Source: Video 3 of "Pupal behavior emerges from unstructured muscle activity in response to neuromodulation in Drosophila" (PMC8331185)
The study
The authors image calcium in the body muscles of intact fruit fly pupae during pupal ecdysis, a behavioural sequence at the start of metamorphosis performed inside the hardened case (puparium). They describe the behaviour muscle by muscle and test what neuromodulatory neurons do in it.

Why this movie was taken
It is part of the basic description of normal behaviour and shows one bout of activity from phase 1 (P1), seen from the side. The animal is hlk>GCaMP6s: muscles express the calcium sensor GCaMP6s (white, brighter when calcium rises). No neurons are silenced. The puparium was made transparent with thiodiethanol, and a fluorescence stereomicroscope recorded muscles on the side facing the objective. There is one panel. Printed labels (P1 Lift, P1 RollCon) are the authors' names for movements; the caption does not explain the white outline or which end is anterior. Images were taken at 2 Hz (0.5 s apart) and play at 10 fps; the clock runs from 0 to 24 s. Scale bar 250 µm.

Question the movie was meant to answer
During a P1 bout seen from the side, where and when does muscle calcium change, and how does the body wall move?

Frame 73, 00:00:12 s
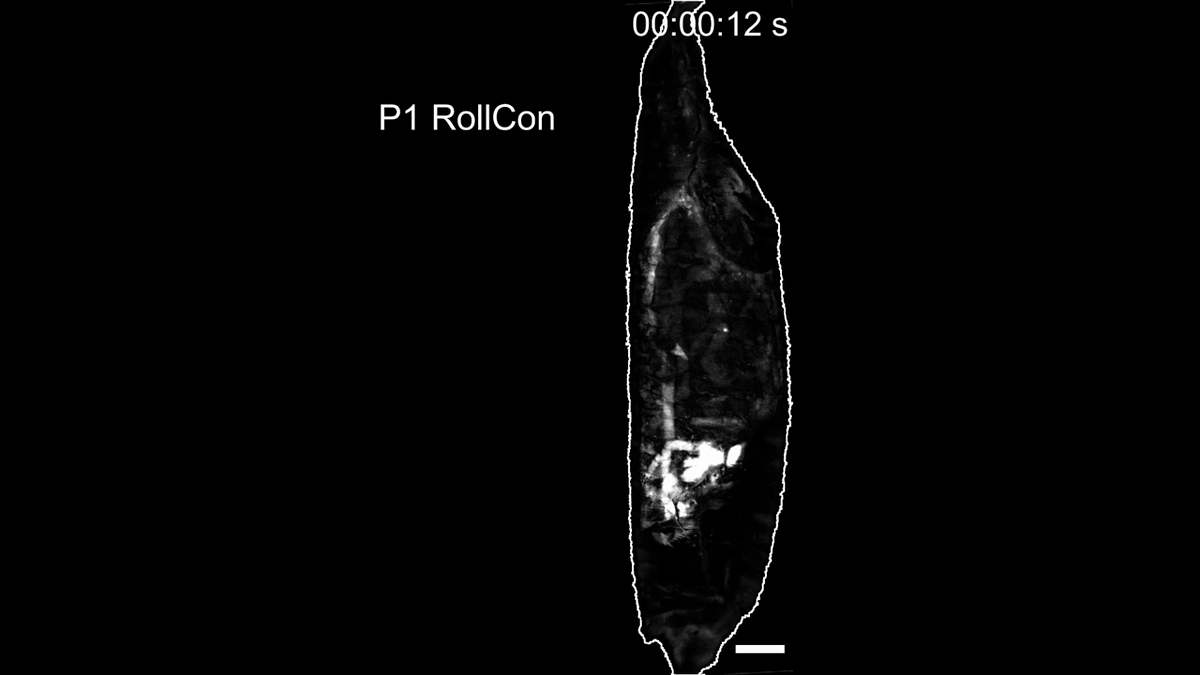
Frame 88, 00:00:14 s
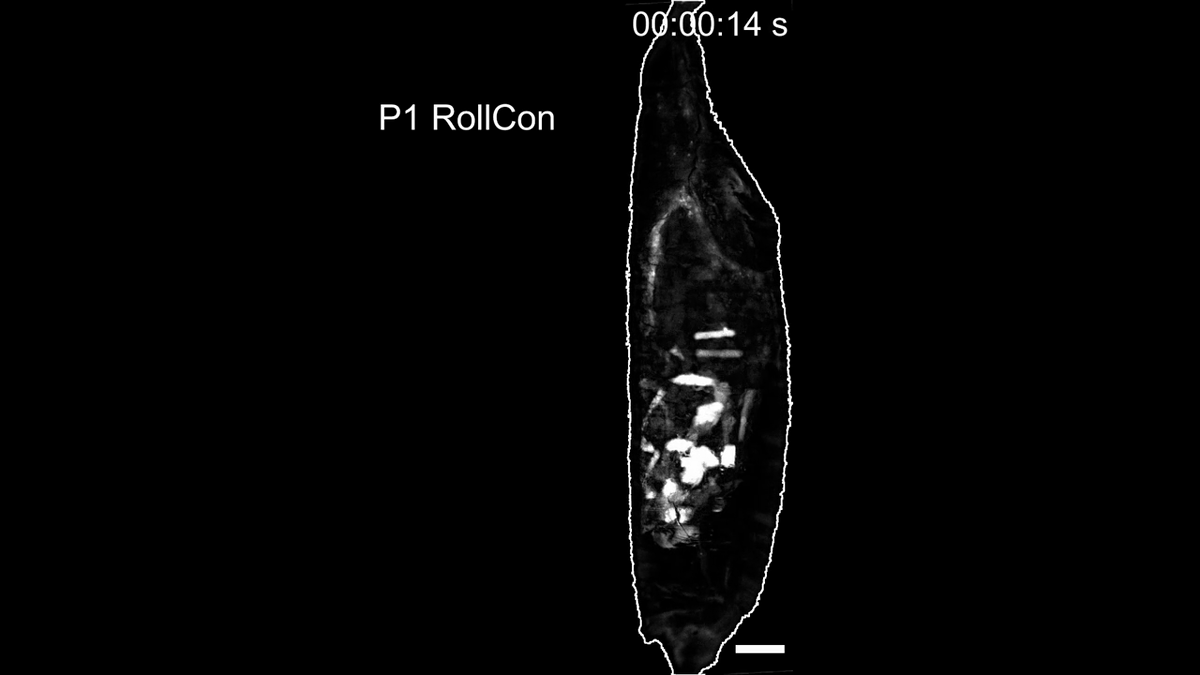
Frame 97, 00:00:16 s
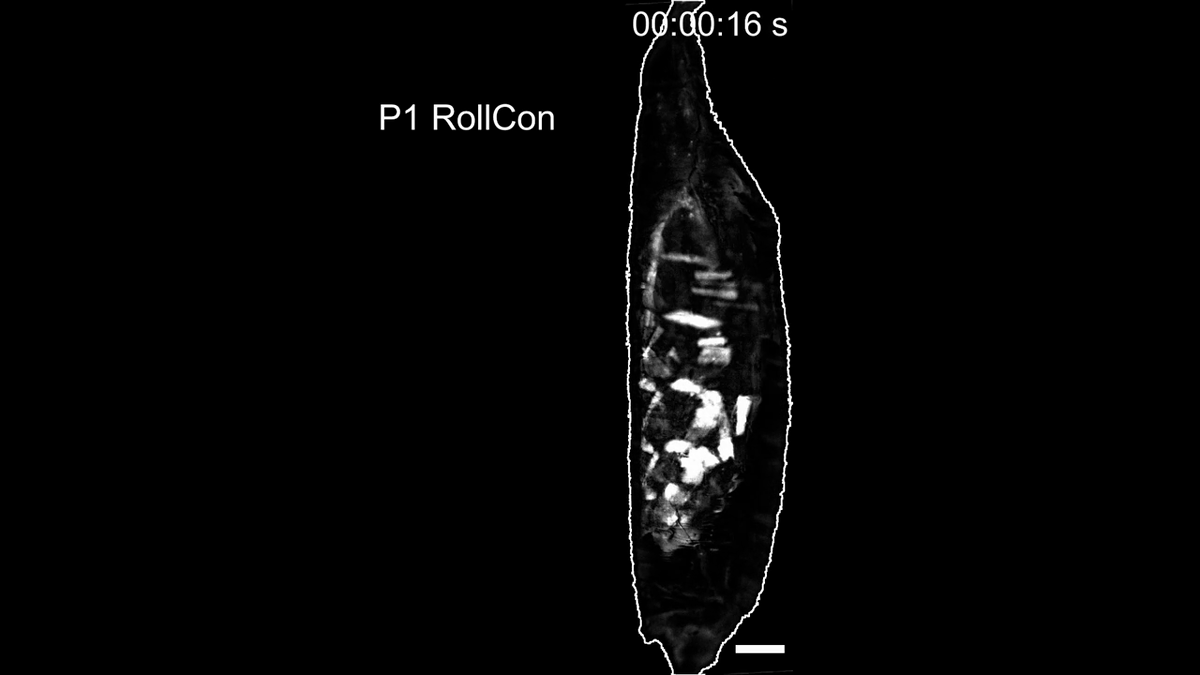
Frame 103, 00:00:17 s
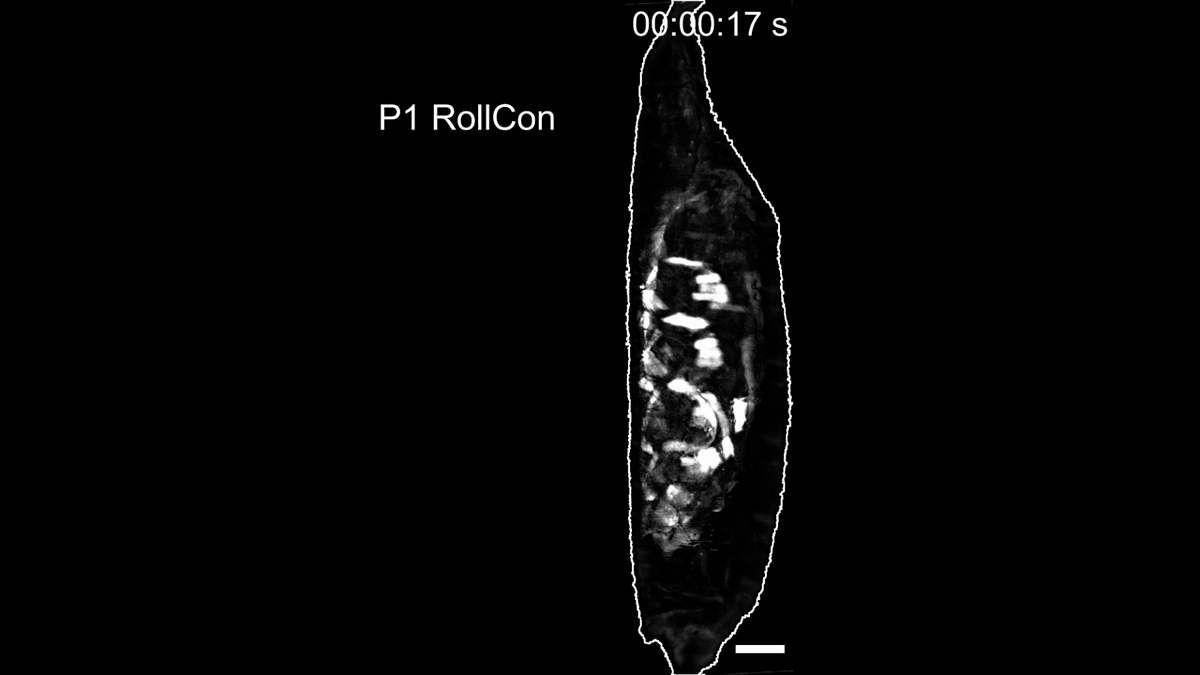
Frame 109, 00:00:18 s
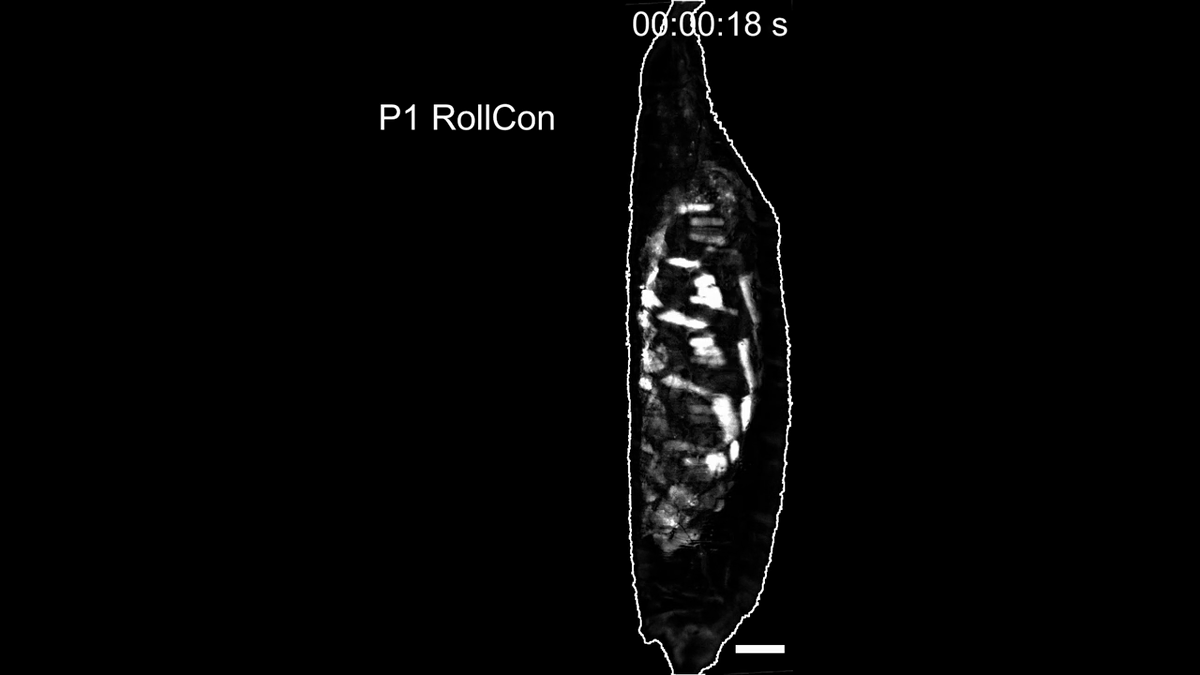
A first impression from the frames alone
Transverse muscles lead dorsal longitudinal muscles in onset and shut-off, with a lag longer than the step between segments. Frames show that transverse sets brighten and bunch first (frames 73-103). The dorsal longitudinal fibres at the same level become bright only after the transverse wave has moved one or two segments ahead (frames 93-118). They are still bright after their transverse partners have dimmed (frames 114-130). The dorsal wall is already indented before these fibres brighten. In crawling larvae, the established order within a segment is longitudinal first, transverse later. Inference: the pupal circuit reverses the intrasegmental order, so that girth squeezing moves fluid before lengthwise pull. At a given moment the longitudinal drive acts on segments that are losing their circumferential grip.

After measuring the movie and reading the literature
Squeezing muscles fire before shortening muscles in pupae
In all four normal rolling contractions shown in three of the paper's films, the muscles that squeeze two mid-abdominal segments of a fly pupa lit up about 1.5-5 seconds before the muscles that shorten the back of the same segment, opposite to larval crawling and to the source paper's own averaged diagram.

First, what was not done. The order could not be tested in unsaturated recordings, in many animals, against Fig 7D's raw annotations, in larvae of the same genotype, or with premotor neurons silenced. No claim is made about cause.

A pupa preparing to leave its old cuticle sends squeezing waves forward along one side. Each segment has transverse muscles, which reduce girth, and longitudinal muscles, which shorten it. I asked which come first.

In this movie the transverse muscles do, in 3 of 3 segments. Using the authors' muscle outlines and M8 as border mark, half-rise in A5, A4 and A3 came at 12.3, 13.8-14.5 and 15.7 s for transverse muscles, and 14.8, 17.2 and 17.6 s for dorsal longitudinals. They also go dark first, and the A4 wall has moved inward 1.5 s before the fibre is first seen.

The named refutation was that dorsal fibres are merely hidden at the edge. In dorsal-view Video 2, M2 lies face-on. In A4 and A3, in both bouts, edge spots light 1.5-2.5 s before M2, so the refutation fails there. With Video 5 (2.8-4.75 s), that makes 4 of 4 normal bouts and 8 of 8 segment-bouts, probably from two animals.

Several measurements go against a wider claim. In A5 the dorsal view does not show the order, 2 of 2 bouts: M2 leads on the right and is lit during Lift on the left. The lag exceeds the segment step in both side-view bouts, but in neither dorsal-view bout, and in A3 here by less than one sample. Later shut-off was not resolved in Video 2. In a CCAP-suppressed pupa one RollCon gave a short lead in one segment and near-coincidence in the next; a second could not be scored.

The source paper shows the order in pictures but plots the contrary. Fig 4A puts the dorsal edge late. Fig 7D (N=10) starts A4 with M2, then PME2, then M8, and the text says transverse activity outlasts M2. The films may be atypical, P1 order is variable (similarity 0.44), or M2 activity belonging to the Lift may have been counted. I cannot decide. Fig 2-figure supplement 2, another P1 montage, was not opened.

Larval crawling is longitudinal first in both directions. The contrast is with literature only. That squeezing moves fluid first, or that a larval circuit is reversed, is untested.

Bottom line: transverse-first onset in A3-A4 is seen in every normal bout available; whether it is usual is about even odds.

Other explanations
1. Dorsal fibres active earlier but hidden at the edge in side view (8% for A3-A4). AGAINST: in Video 2 M2 lies face-on and is dark while its segment's edge spots are bright (right A4 17.0 v 19.5 s). FOR: at A5 the dorsal view does show an early M2, so there the rival stands.
2. Wrong segment pairing (7%). AGAINST: A3 and A4 dorsal bars span the same levels as their M21-23 sets and end at the M8 border. Pairing A5 M2 (14.8 s) with A4 transverse (13.8-14.5 s) would shrink the lag below 1 s, so the size depends on pairing.
3. The films are atypical and Fig 7D gives the true average (about 40%). FOR: N=10 there against 4 bouts here from perhaps 2 animals; P1 order is variable. AGAINST: 4 of 4 normal bouts go the other way.
4. A scoring or plotting problem in Fig 7D (possible, not tested). Plotted durations (M2 about 9 s, PME2 about 7 s, M8 about 6 s by eye) resemble the movie while the order does not; M2 activity belonging to the Lift could be scored as early onset. Raw annotations were not available.
5. Display artefact (under 3%). AGAINST: regular 0.5 s updates and a dark baseline before each rise.
6. Different calcium decay or optics by muscle type (15%, shut-off only). It cannot explain the onset order.

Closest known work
Nearest: PMC8331185 (source, opened): same muscles and behaviour; its A4 average (Fig 7D) is longitudinal first, transverse last. Left as new: the opposite order in 4 of 4 bouts of its own films (A3-A4).
PMC4980426 (Zwart 2016, opened): larval forward crawling, longitudinal before transverse by about 42 degrees, set by a GABAergic delay neuron; suggests a switch to co-contraction, shows no reversal and no pupa in the passages read.
PMC6572865 (Kohsaka 2019, opened): longitudinal first in forward and backward crawling; transverse muscles of one segment are paired with longitudinals of the next segment ahead, the converse of the pairing here.
PMC5720592 (Diao 2017, opened): Phase I as lifting plus rolling lateral-wall contractions; passages found give no within-segment order.
PMC8134441, PMC10409504, PMC13615696: abstract openings only, not opened.

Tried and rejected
An automatic A5 dorsal box had a high baseline (121) from Lift tissue and gave half-on 14.82 s, kept only as a check on the line profile. The 5-SD onset rule was triggered by drifting wall (D_A4 at 14.08 s, LT_A2 at 14.4 s): taken literally it gives an A4 lag of only 0.6 s (13.50 v 14.08 s), but the image at that time shows moving wall and no fibre, so half-rise was used. That script then stopped on the M8 boxes. A2 was not used: no clear dorsal A2 fibre was isolated. Frame matching gave best correlations 0.45-0.77, so the Video 5 RollCon is not the same footage, though it may be the same animal. In Video 2 the edge boxes are left and re-entered by the moving wall, so shut-off was not scored there.

